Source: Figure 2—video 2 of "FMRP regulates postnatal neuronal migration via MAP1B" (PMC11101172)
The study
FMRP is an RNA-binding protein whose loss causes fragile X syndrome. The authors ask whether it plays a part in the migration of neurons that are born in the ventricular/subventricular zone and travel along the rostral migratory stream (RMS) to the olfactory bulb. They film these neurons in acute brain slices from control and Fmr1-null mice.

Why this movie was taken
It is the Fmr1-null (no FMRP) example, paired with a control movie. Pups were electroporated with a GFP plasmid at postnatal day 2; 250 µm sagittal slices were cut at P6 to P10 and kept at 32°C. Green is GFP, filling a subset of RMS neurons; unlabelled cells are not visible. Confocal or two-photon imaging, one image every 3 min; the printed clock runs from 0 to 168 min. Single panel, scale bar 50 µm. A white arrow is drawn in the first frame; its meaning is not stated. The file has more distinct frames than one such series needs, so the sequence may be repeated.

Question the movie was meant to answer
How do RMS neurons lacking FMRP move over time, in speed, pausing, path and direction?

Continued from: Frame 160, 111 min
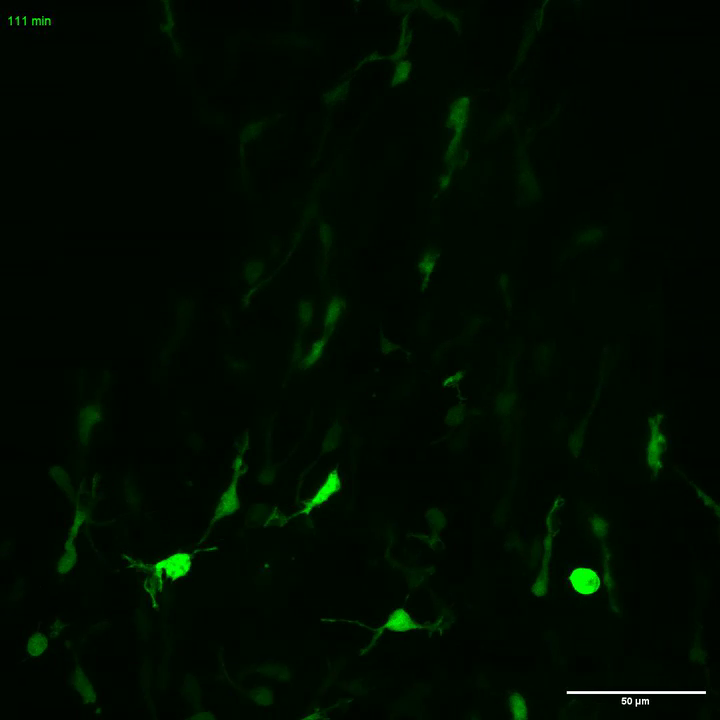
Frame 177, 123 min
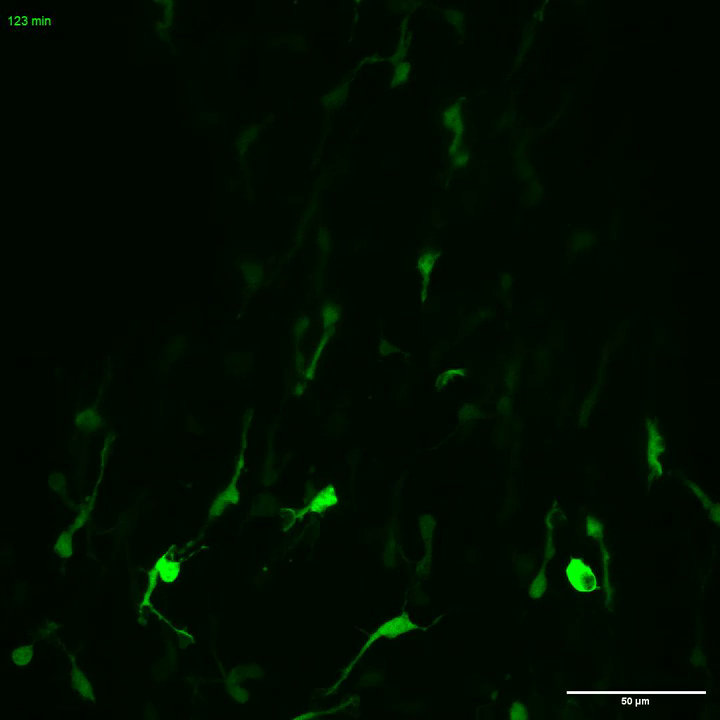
Steering dominates over soma transport in this interval. The forked neuron finally resolves its competition: it withdraws one of its paired slender branches to a stub by 120 min and loses it by 123, while the other thickens and lengthens by roughly 15 µm. Its soma stretches along that axis but moves only about 3 µm, probably as microtubules and adhesions favour a single front.

The central leader consolidates its branched front into one stout process, then sends a thin extension from its end at a sharp angle, reaching about 35 µm in all. Its soma stays near the bend, so this is a turn in the path, not yet a soma movement. Its partner stalls again as its process shortens into frilled loops. The neuron along the arrow extends its tip by about 9 µm without moving its soma.

The brightest cell sprouts points without dividing. A rounded dark space about 5 µm wide reappears inside it, weakening my fold explanation; a vacuole or an enwrapped neighbour remain possible.

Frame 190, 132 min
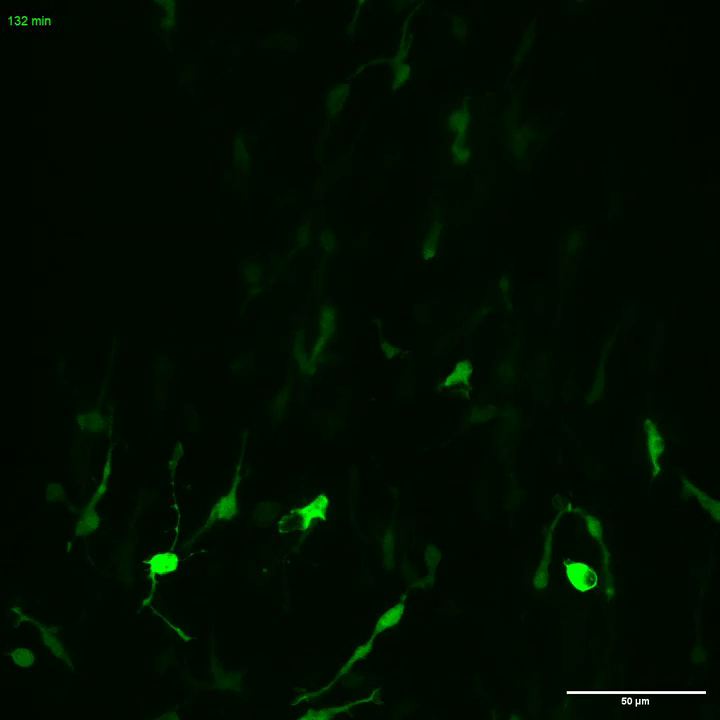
The central leader is setting up a second front rather than following its turn, so my 123 min reading of a settled change of path was premature. A leaf-shaped growth cone leaves the opposite side of its soma by 126 min and then advances on a thin, beaded shaft to about 40 µm by 132. The older process thins but keeps its bend and tip, and the soma holds between the two. Probably actin drives the cone while microtubules and membrane extend the shaft behind it, with neither side yet winning the nucleus.

A neuron at the left shows the other mode: its soma jumps about 12 µm into its process, nearly all between 126 and 129 min, with a small remnant behind.

The formerly forked neuron drops its rear side branch, extends its tip and forms a swelling about 15 µm ahead of a nearly stationary soma, probably preparing nucleokinesis. The leader's partner curls its front into a thin-edged pocket without much advance.

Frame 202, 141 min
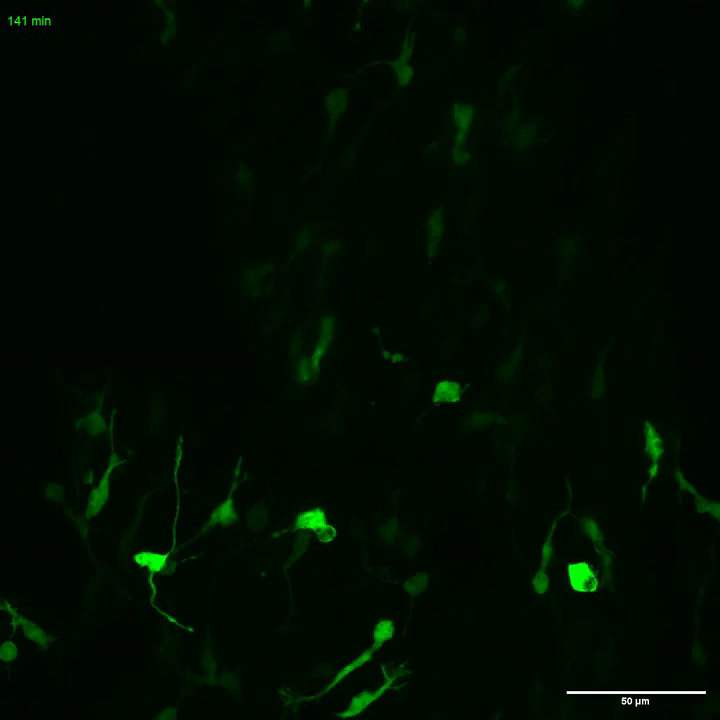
The neurons split here between those that convert a prepared front into soma movement and the central leader, which still cannot choose. The formerly forked neuron fits the nucleokinesis I predicted: its soma becomes compact about 5 µm forward as the swelling ahead merges into a smooth process with a branched tip. The fainter neuron beside its rear moves about 11 µm into its own process, mostly after 135 min. A cell at the lower edge travels the other way past them, soma and splaying growth cone each advancing over 10 µm, so direction is set cell by cell.

The leader's new process loses its beads and leaf-shaped cone and becomes an even shaft, barely longer, probably as microtubules fill it. Its older process also persists, and the soma stretches about 5 µm sideways, toward neither.

Its partner's pocket collapses by 135 min and a ring-shaped lamella, about 6 µm wide, appears on another side by 141, protruding without sustained traction.

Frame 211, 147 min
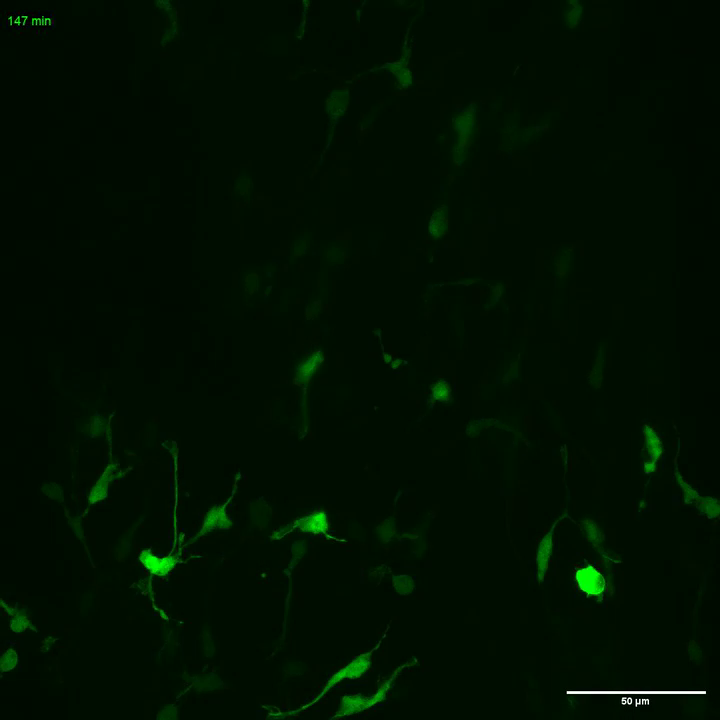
The neurons convert prepared fronts into soma transport, and the central leader starts to favour one of its two fronts. The formerly forked neuron makes a large nucleokinetic step of about 17 µm: its compact soma stretches into a spindle by 144 min, and then about two-thirds of the movement follows by 147, leaving a thin trailing process. Its tip advances less, so probably rear actomyosin drives the nucleus toward an anchored front. Beside the brightest cell, a neuron's soma waits while its thin tip extends, then moves roughly 10 µm into the process between 144 and 147 min.

The leader's older, bent process shortens and becomes knobbly, while its newer shaft keeps its length and spreads a small growth cone. Probably microtubule support now favours the newer side, but the soma has not followed.

Its partner replaces the ring-shaped lamella with a thin spike, still without net travel. The brightest cell rounds and sprouts short points as its dark space becomes indistinct, so the identity of that space remains open.

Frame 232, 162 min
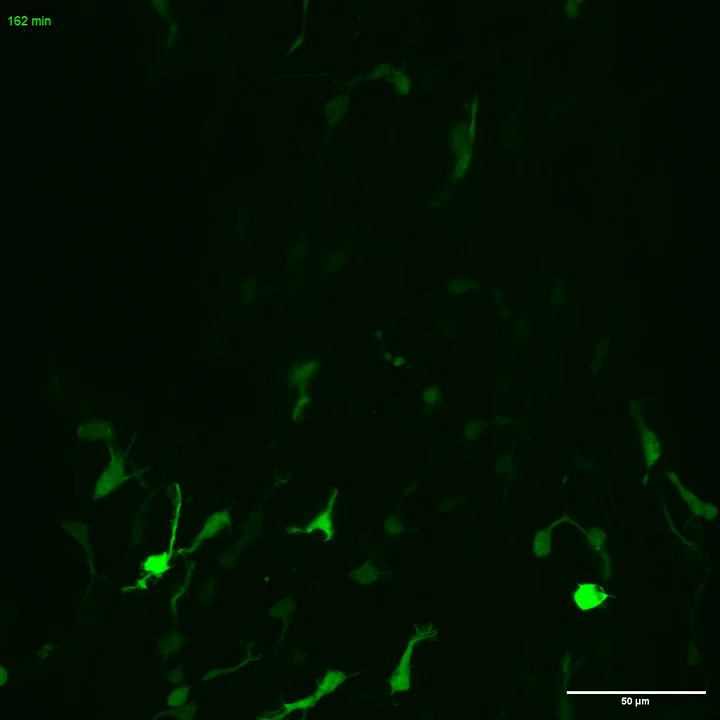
The neurons are translocating at the lower edge while others keep switching fronts. One neuron there carries its soma about 20 µm toward a splayed growth cone that advances less, withdrawing its rear. The neuron passing it moves roughly 9 µm the opposite way. Probably rear actomyosin drives both somata toward anchored fronts, each with its own polarity.

The central leader corrects my 147 min reading: its newer shaft steadily loses about 14 µm and thickens into a looped tip. It also starts a third front. A small fan at the base of the older, knobbly process becomes a loop-tipped branch by 150 min and reaches about 20 µm by 153, as the older process withdraws to a stub; by 162 the new branch is short too. None of these fronts gains the soma, so replacing a front does not resolve its polarity. Its partner replaces the spike with a process about 12 µm long at a new angle, still without net travel.

The neuron beside the brightest cell pauses after its step, its soma rounding as its thin tip retracts about 11 µm; a second branch, a faint thread until about 153 min, thickens into an arch to a neighbour's soma, though it may be the neighbour's own. The brightest cell's rimmed dark space reappears, then shifts to its edge, still unexplained.

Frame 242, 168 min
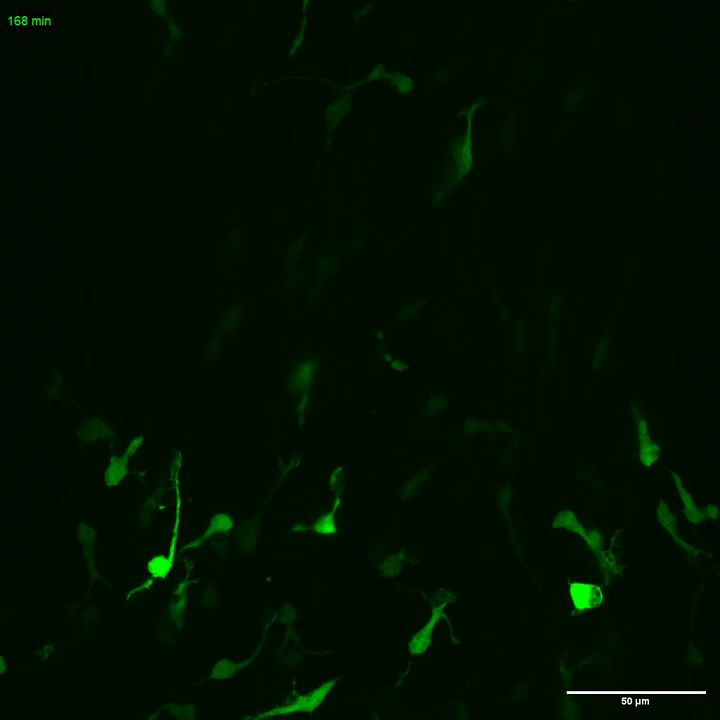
The neurons end the recording still alternating between extending fronts and moving somata. The neuron beside the brightest cell loses its thin upright branch and keeps the bent one, which passes its neighbour's soma to a branched growth cone. Its soma then moves about 12 µm into the bend, mostly after 165 min, so the arching branch was its own, not the neighbour's. At the lower edge, one neuron extends its tip roughly 14 µm by 165 min, then its soma jumps about 16 µm, probably through microtubule coupling and rear actomyosin. Another moves about 15 µm as its splayed growth cone forks.

The central leader lengthens its newer shaft again by about 11 µm and rounds its soma, but still does not follow either front. Its partner also extends without moving. The brightest cell stays unpolarised around its unexplained dark space. These neurons clearly can translocate, but show frequent pauses, retractions and mixed directions; whether losing FMRP makes these more common needs the paired control.

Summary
These GFP-filled, FMRP-null neurons migrate by a cycle known from other work: a leading process explores, a swelling forms ahead of the nucleus, and the soma then moves in a step (PMC7838331). All these stages appear here, although centrosomes, microtubules and actomyosin are unlabelled. A bright neuron's process swelled at 21 min, and its soma advanced by 33. It then grew an opposite process and reversed by 66. The central leader extended about 25 µm by 45 min, and its soma travelled roughly 55 µm between 45 and 123 min. It then built competing fronts, replacing one with a third at 147–153, and moved only about 5 µm by 168 min. The neuron that forked at 84 min reached its branch point at 90, still held competing processes at 111, chose one by 123 and stepped about 17 µm by 147. The neuron along the arrow advanced early, then hardly moved after 45 min. The brightest cell repeatedly changed fronts without settling. Late jumps of 12–16 µm at 162–168 min show that translocation still works.

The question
Set beside its control, the movie answers much of this. FMRP-null neurons move in discontinuous steps, with soma advances of about 5–17 µm over 3–6 min separated by pauses that can exceed 40 min (central leader, 123–168). Across automatically tracked somata, the null field averages about 32 µm/h including pauses and the control about 57; null somata move less than 1.5 µm in roughly 70% of 3 min intervals, control somata in roughly 40%. So slower net migration goes with more time paused. Direction differs most: of somata that travel over 8 µm, about three quarters in the control stay within 45° of the arrow and a tenth go against it, whereas null somata split about equally (near 40% each). Tissue in the lower half of the null field itself sinks about 15 µm away from the arrow; I subtracted that, and without the correction the null cells look still more reversed. Paths bend, fork or reverse (57–66, 123–132), but path straightness showed no clear difference. These are one slice each and approximate tracks; they show the contrast but cannot prove that FMRP loss causes it. Depth movement is unseen and the arrow's meaning unstated, though most control neurons point and travel along it.

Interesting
1. Growth fronts often form thin loops around dark spaces 5–6 µm wide (leader's partner at 45, 132 and 141 min; other tips at 162–168), and the brightest cell encloses a similar space. Looped tips also occur in the control, so loops alone are not a sign of FMRP loss. They could be lamellae wrapping unlabelled neighbours, or macropinocytic cups or vacuoles. The loops are clear, their nature is not. A membrane marker, a label for all nuclei and fluid dextran would separate these.

2. Long processes do not ensure soma movement. The leader keeps at least two fronts from 132 min while its soma stays. Possibly none gains enough traction or microtubule support to capture the centrosome; I am fairly sure of the uncoupling, not the cause. An actin defect is an alternative, since losing the actin-binding protein drebrin also makes RMS neuroblasts branch (PMC4422745). MAP1B is an FMRP target that rises in FMRP-deficient human neurons (PMC10293283), so centrosome and microtubule reporters, with MAP1B lowered, would test the first idea in both genotypes.

3. One neuron turns its former leading side into a trailing process (57–66 min). This suggests its polarity machinery can swap poles without a wide turn. The reversal is convincing; centrosome relocation is a guess, testable by two-colour centrosome and nucleus imaging in control and null cells.

